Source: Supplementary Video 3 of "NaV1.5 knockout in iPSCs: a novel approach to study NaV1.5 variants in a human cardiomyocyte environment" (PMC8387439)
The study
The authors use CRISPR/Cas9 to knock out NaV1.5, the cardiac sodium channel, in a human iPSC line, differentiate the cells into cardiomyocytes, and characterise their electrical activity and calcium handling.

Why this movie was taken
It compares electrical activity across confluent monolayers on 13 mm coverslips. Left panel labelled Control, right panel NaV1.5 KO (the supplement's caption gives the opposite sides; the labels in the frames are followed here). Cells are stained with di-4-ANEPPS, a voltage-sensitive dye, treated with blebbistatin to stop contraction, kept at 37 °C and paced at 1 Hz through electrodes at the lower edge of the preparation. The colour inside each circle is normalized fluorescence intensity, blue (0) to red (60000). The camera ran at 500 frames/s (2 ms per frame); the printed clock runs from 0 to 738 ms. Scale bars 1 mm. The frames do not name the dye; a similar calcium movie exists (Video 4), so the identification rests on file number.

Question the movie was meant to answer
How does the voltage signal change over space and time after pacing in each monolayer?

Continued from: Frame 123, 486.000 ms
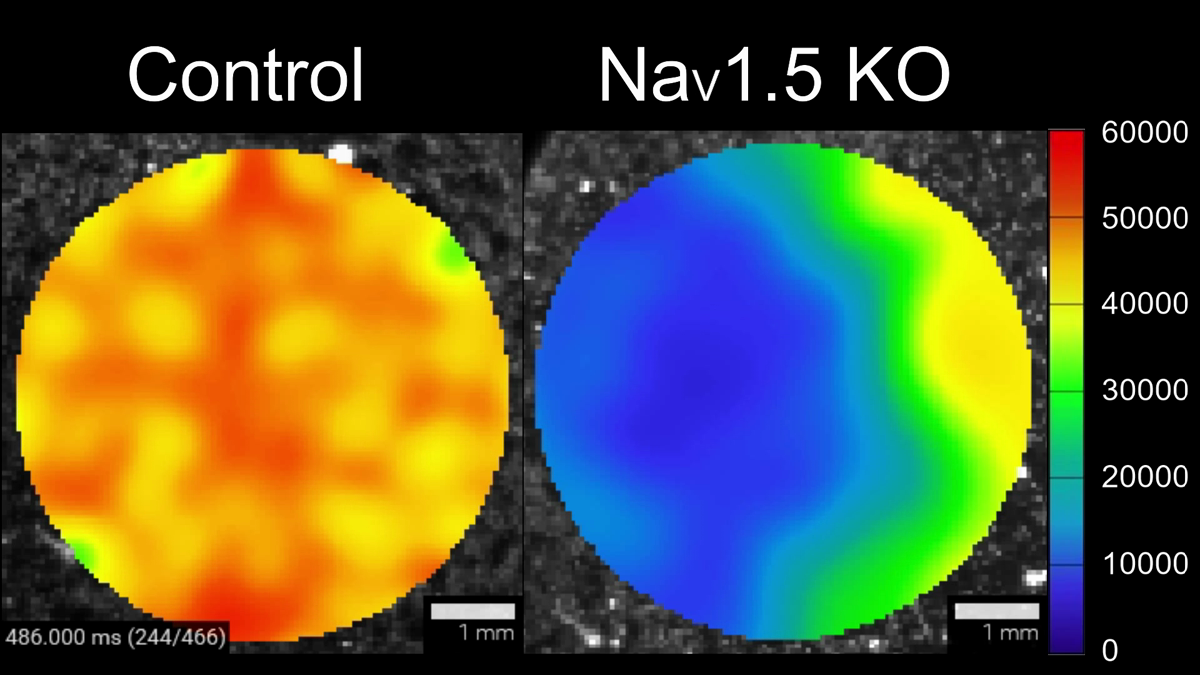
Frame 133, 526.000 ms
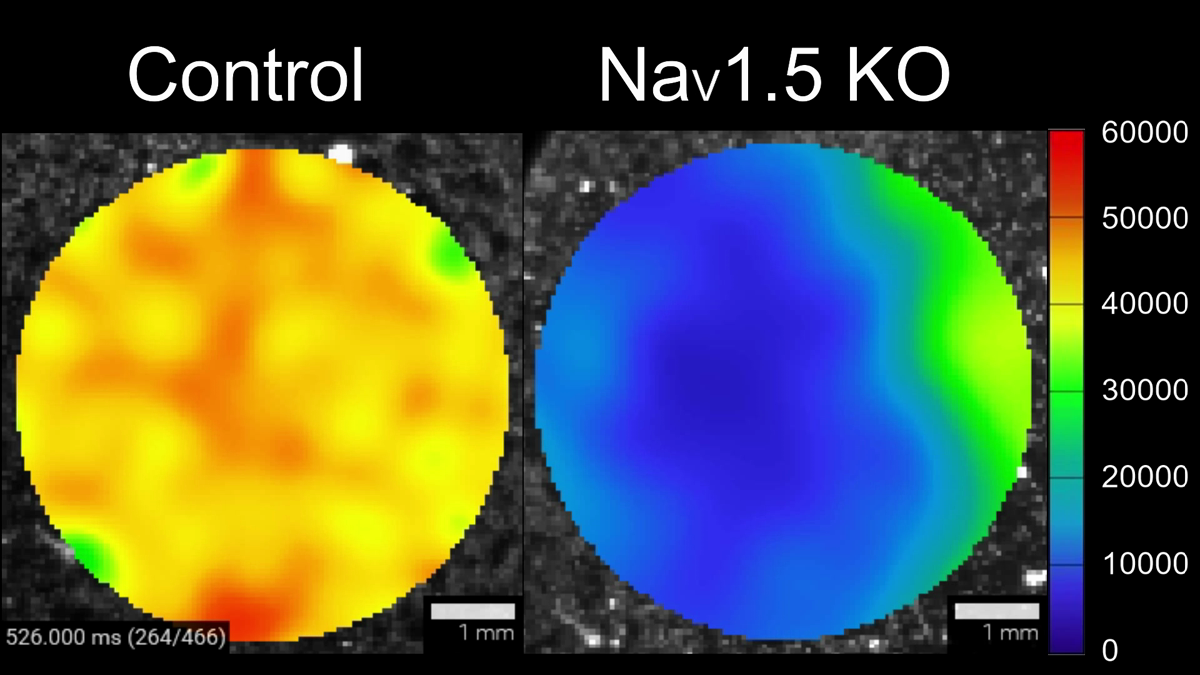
The knockout sheet is close to recovering completely, with less than a tenth of it, along the far edge, still above half amplitude, down from about a fifth. The half-amplitude tail moves about 0.6 mm in 40 ms at mid-height (1.5 cm/s) and sweeps off the lower edge. Cells at the lower far edge, the last to fire at about 295 ms, drop below half scale after roughly 200 ms, while cells higher on that edge, which fired about 20 ms earlier, still read about 36,000. Action potential duration therefore varies locally, and recovery no longer strictly follows firing order; differing potassium or calcium current could explain this.

The early margin still reads about 11,000 to 13,000 with no trend, as expected of noise on an edge offset.

Control cells sink from about 46,000 to 44,000. Three marginal spots are near half amplitude, but no tail spreads from them, and most cells have now stayed above it for over 460 ms.

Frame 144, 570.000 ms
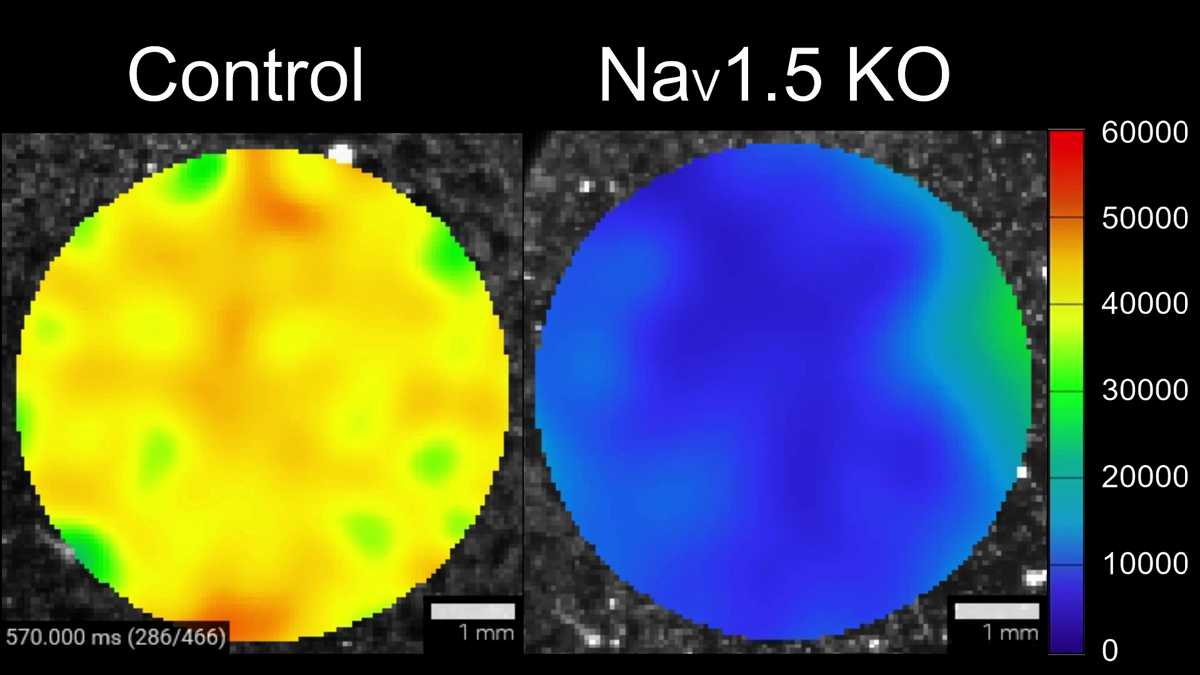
The knockout sheet completes half-repolarisation everywhere, as its last depolarised cells, midway along the far edge, fall from about 36,000 to 25,000 and cross half amplitude by about 555 ms. Their decline steepens to roughly 250 units per ms, from about 130 in the previous interval. That fits terminal repolarisation, when calcium channels have closed and hERG-type potassium channels, recovering from inactivation, probably pass more outward current. These cells fired at about 277 ms, so their action potentials last about 275 ms, against about 200 ms at the lower far edge and 220 ms mid-sheet, which strengthens the case for local differences in duration. The early margin stays near 12,000 and the deepest lobes keep shifting, probably with noise.

Control cells still decline slowly, from about 44,000 to 41,000. Marginal spots enlarge and a few dim islands emerge inside the sheet, recurring in the same places from about 550 ms. Recovery is therefore starting at scattered sites, although weak local dye signal could exaggerate it.

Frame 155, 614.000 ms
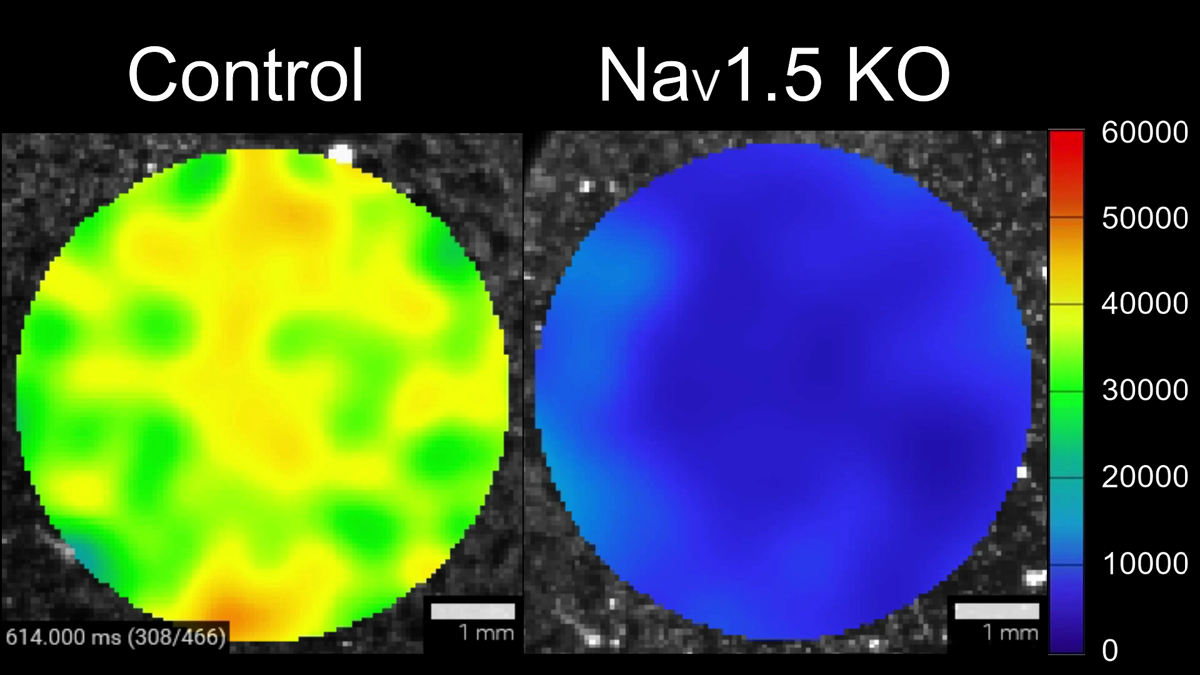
The knockout sheet returns to near rest, while the control slips faster out of its late plateau. The last depolarised knockout cells, midway along the far edge, fall from about 25,000 to 15,000 within 20 ms (some 500 units per ms), then slow toward 9,000. This fits terminal repolarisation: IK1-type current probably adds to hERG-type current as voltage becomes more negative, then the driving force shrinks near the resting potential.

The early margin stays at about 12,000 long after recovery, no lower than it read at 0 s. That favours a lasting edge offset, which is enough to account for its faint brightness before the beat.

Control cells sink from about 41,000 to 37,000, at about twice their earlier pace, as their dim islands widen and begin to join. The lower early-firing margin crosses half amplitude around 600 ms, but no ordered tail follows. Most control cells remain above it after 550 ms, more than twice the knockout's duration.

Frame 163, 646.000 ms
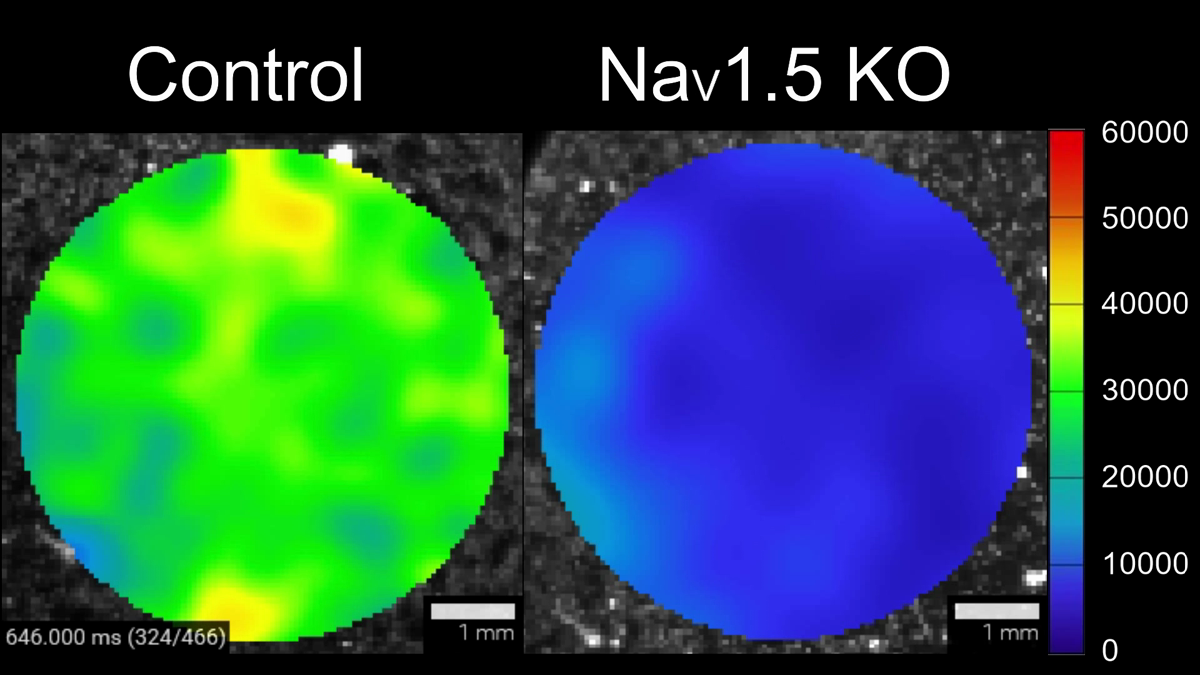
The control sheet now enters its main phase of repolarisation, with almost all its cells falling together. Typical cells drop from about 37,000 to 30,000, at roughly 220 units per ms, against about 100 in the previous interval and 50 in the earlier late plateau. The speeding up is gradual, with no sharp onset. As calcium current wanes, hERG-type potassium current probably grows as its channels recover from inactivation, so each step toward rest speeds the next.

Nearly half the sheet is at or below half amplitude by 646 ms. Cells of the lower half lead those of the upper half, and the early-firing side leads the far side by less, while marginal patches at top and bottom stay near 35,000 to 40,000. The dim islands sink in parallel with their surroundings, consistent with a modest local lead in repolarisation that gap-junction coupling would limit, although uneven dye signal remains possible. Mid-sheet control action potentials thus last about 610 ms at half amplitude, nearly three times the knockout's.

Knockout cells stay near rest without refiring, and their early margin keeps its offset.

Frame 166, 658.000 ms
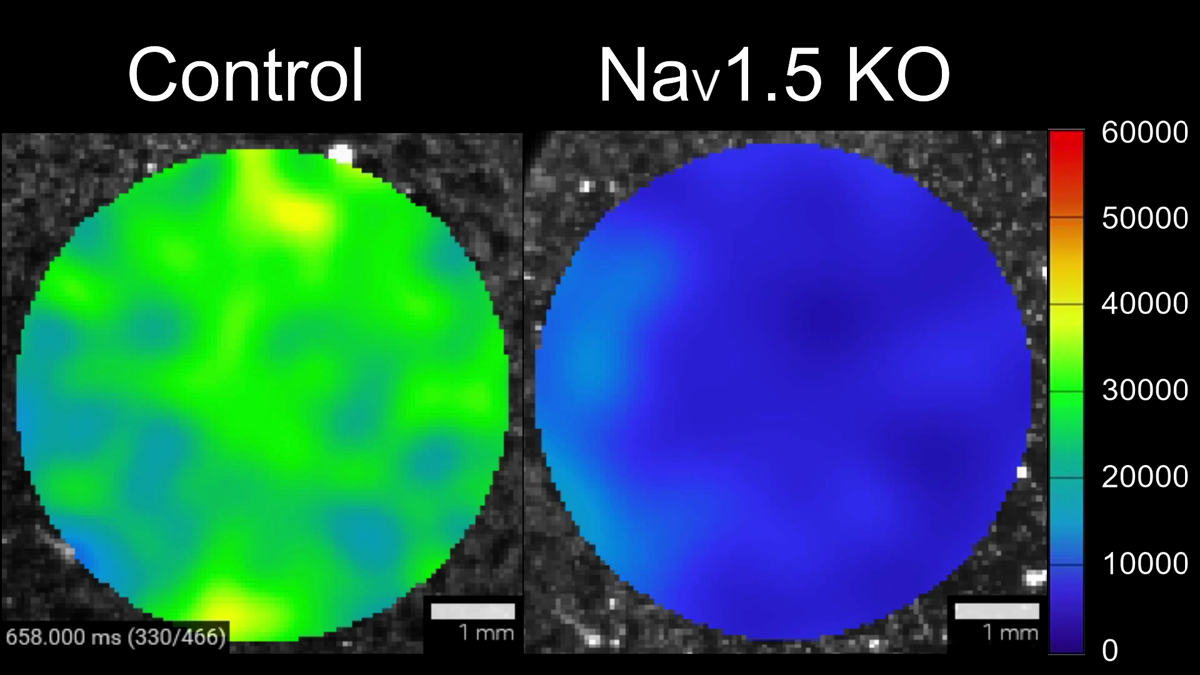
The control sheet continues its main repolarisation at a nearly steady pace, and most of its cells are now below half amplitude. Typical cells fall from about 30,000 to 27,000 in 12 ms, or roughly 250 units per ms. The dim islands (about 22,000 to 18,000) and the still-depolarised upper and lower margins (about 40,000 to 37,000) fall by similar amounts. Outward potassium current therefore probably exceeds inward current throughout the sheet.

At this rate, an island 9,000 below its neighbours would be about 35 ms ahead in recovery. Activation took only about 50 ms and swept smoothly across, so firing order could explain the early-firing side's modest lead but not the scattered islands. Those fit small local differences in action potential duration, or an uneven dye signal, since their offset barely changes as voltage falls. The islands widen without sending out a tail.

Knockout cells remain at rest; their faint lobes only flicker.

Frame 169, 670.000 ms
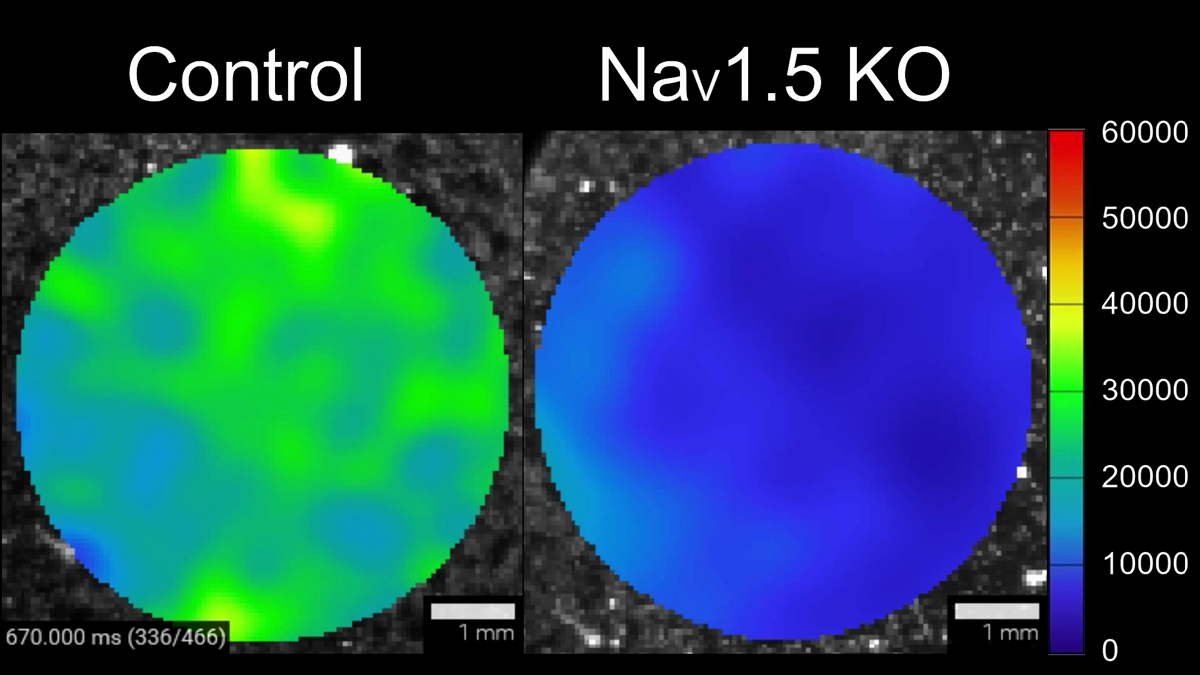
The control sheet keeps repolarising as a whole, and its lower early-firing cells now show a clearer lead. Typical cells fall from about 27,000 to 24,000 in 12 ms, roughly 260 units per ms, so net outward current, probably hERG-type potassium current, persists. Cells on the lower early-firing side have reached about 16,000 to 20,000, and their separate islands merge into one broad region, while much of the upper far side remains near 25,000 to 30,000.

Firing order explains only part of this. The early-firing side leads the far side by roughly 20 ms, although it fired nearly 40 ms sooner, and the lower half leads the upper by about 35 ms even though the wave crossed from side to side. A lower far-side island is also nearly as low despite firing later, and the upper margin still reads about 35,000. Local differences in action potential duration, or uneven dye signal, therefore probably set most of the pattern.

Knockout cells stay at rest; their shifting faint lobes show no new excitation.

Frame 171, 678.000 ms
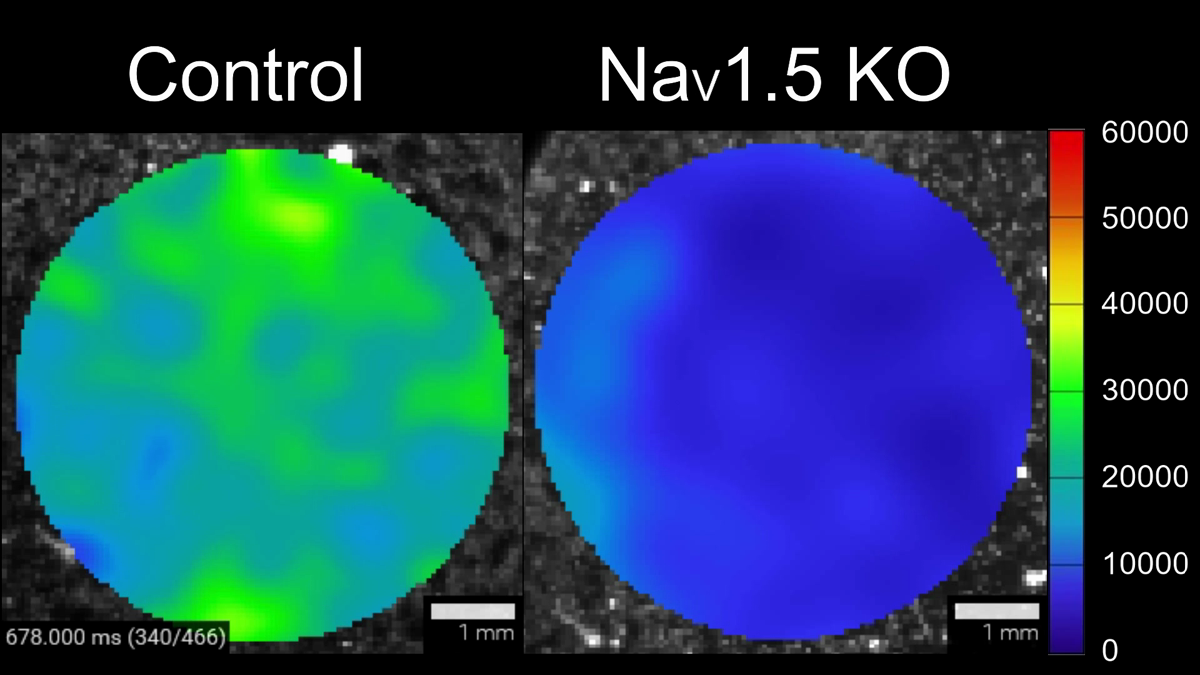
The control sheet keeps repolarising everywhere at once, with typical cells falling from about 24,000 to 22,000 in 8 ms. That is roughly 275 units per ms, slightly faster than before, so net outward current, probably hERG-type potassium current, is still growing or at least holding. These cells show no late acceleration like the roughly 500 units per ms seen in the last knockout cells. Weak IK1, known in many iPSC-derived cardiomyocytes (PMC4315032), could contribute, but noise and separate normalization make that comparison loose.

The lower early-firing cells still lead, near 15,000 to 18,000, while intermediate voltages between the dim islands on the far side drop to about 20,000. Few cells remain above half amplitude. The upper and lower marginal patches shrink as they fall to about 35,000 and 32,000. Current flowing through gap junctions into more repolarised neighbours may help pull them down, although their own potassium current could suffice.

Knockout cells stay at rest, their lobes only flickering.

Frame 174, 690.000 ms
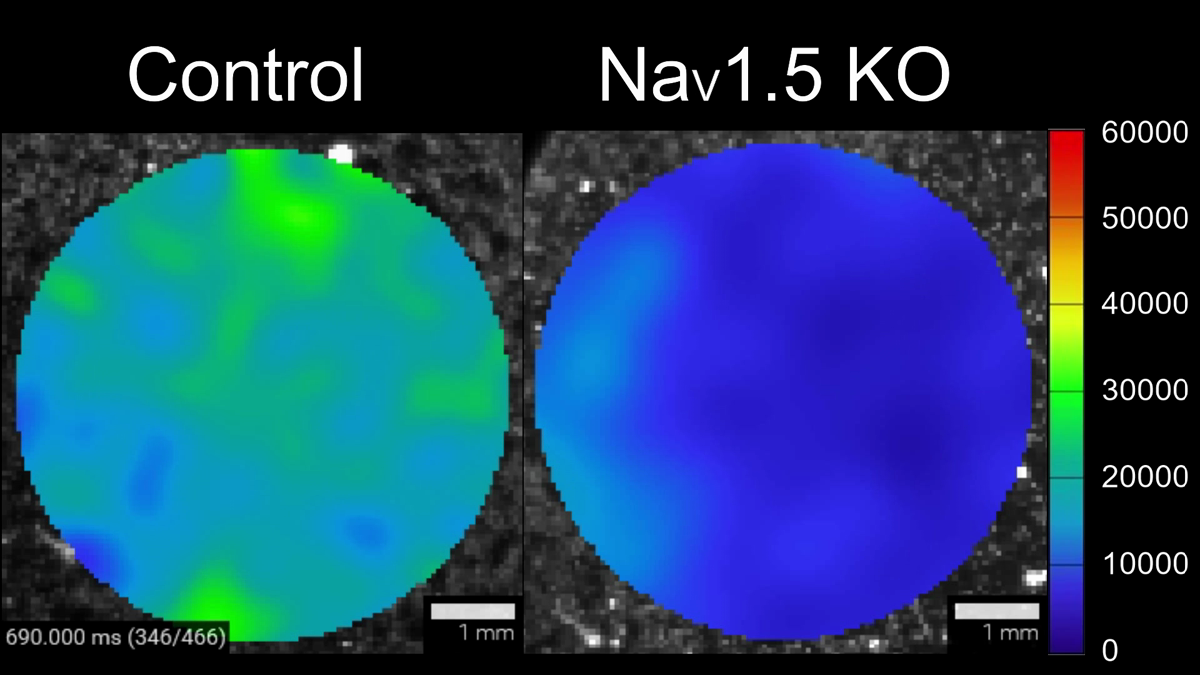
The control sheet is well into its final repolarisation, and voltage differences between its regions are starting to even out. Typical cells fall from about 22,000 to 19,000 in 12 ms, nearly 300 units per ms, the fastest pace so far. The bridges of more depolarised cells between the islands drop by about 3,000 and break up, while most islands lose only about 2,000. Such convergence is expected if cells already nearer rest have less driving force for potassium efflux, and if gap junctions pull laggards down. It modestly favours real timing differences over a fixed dye offset, which I had suggested because island offsets barely changed.

The upper margin falls to about 31,000 to 32,000 and the lower to about 30,000, so the last control cells are now reaching half amplitude, over 620 ms after firing.

Knockout cells remain at rest. A lower lobe brightens briefly near 682 ms and fades without spreading, so it is probably noise.

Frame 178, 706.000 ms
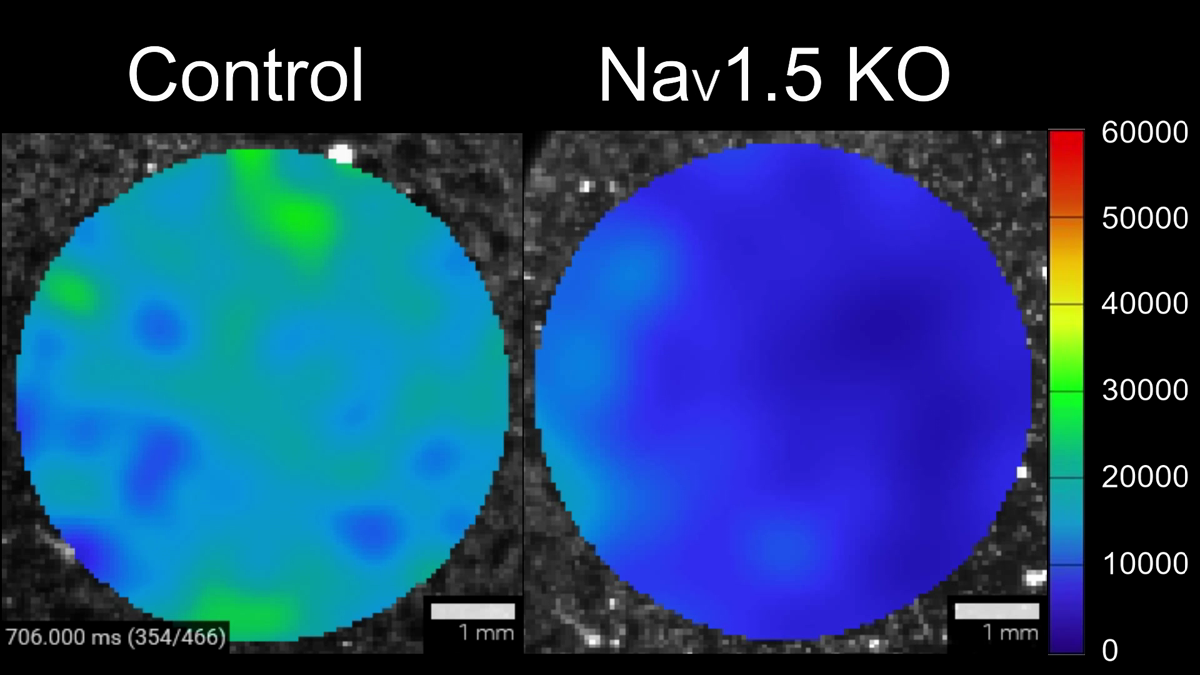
The control sheet goes on repolarising more slowly, and its last cells have now dropped below half amplitude. Typical cells fall from about 19,000 to 16,000 in 16 ms, or some 190 units per ms, about two thirds of the pace just before. A shrinking driving force for potassium efflux could explain this. The core of the upper patch crosses half amplitude just before 700 ms, some 660 ms after those cells fired, and reads about 28,000 at 706 ms.

The more depolarised bridges sink into their surroundings by about 3,500, while the islands drop by only about 2,000, and a lower far-side one stands out again. Regions thus keep converging, which again suits early-recovering islands better than a fixed dye offset. A small patch on the upper early-firing side stays near 24,000, which suggests locally delayed recovery or an offset.

Knockout cells remain at rest. Their lower lobe brightens again to about 10,000 without spreading, so it is still probably noise.

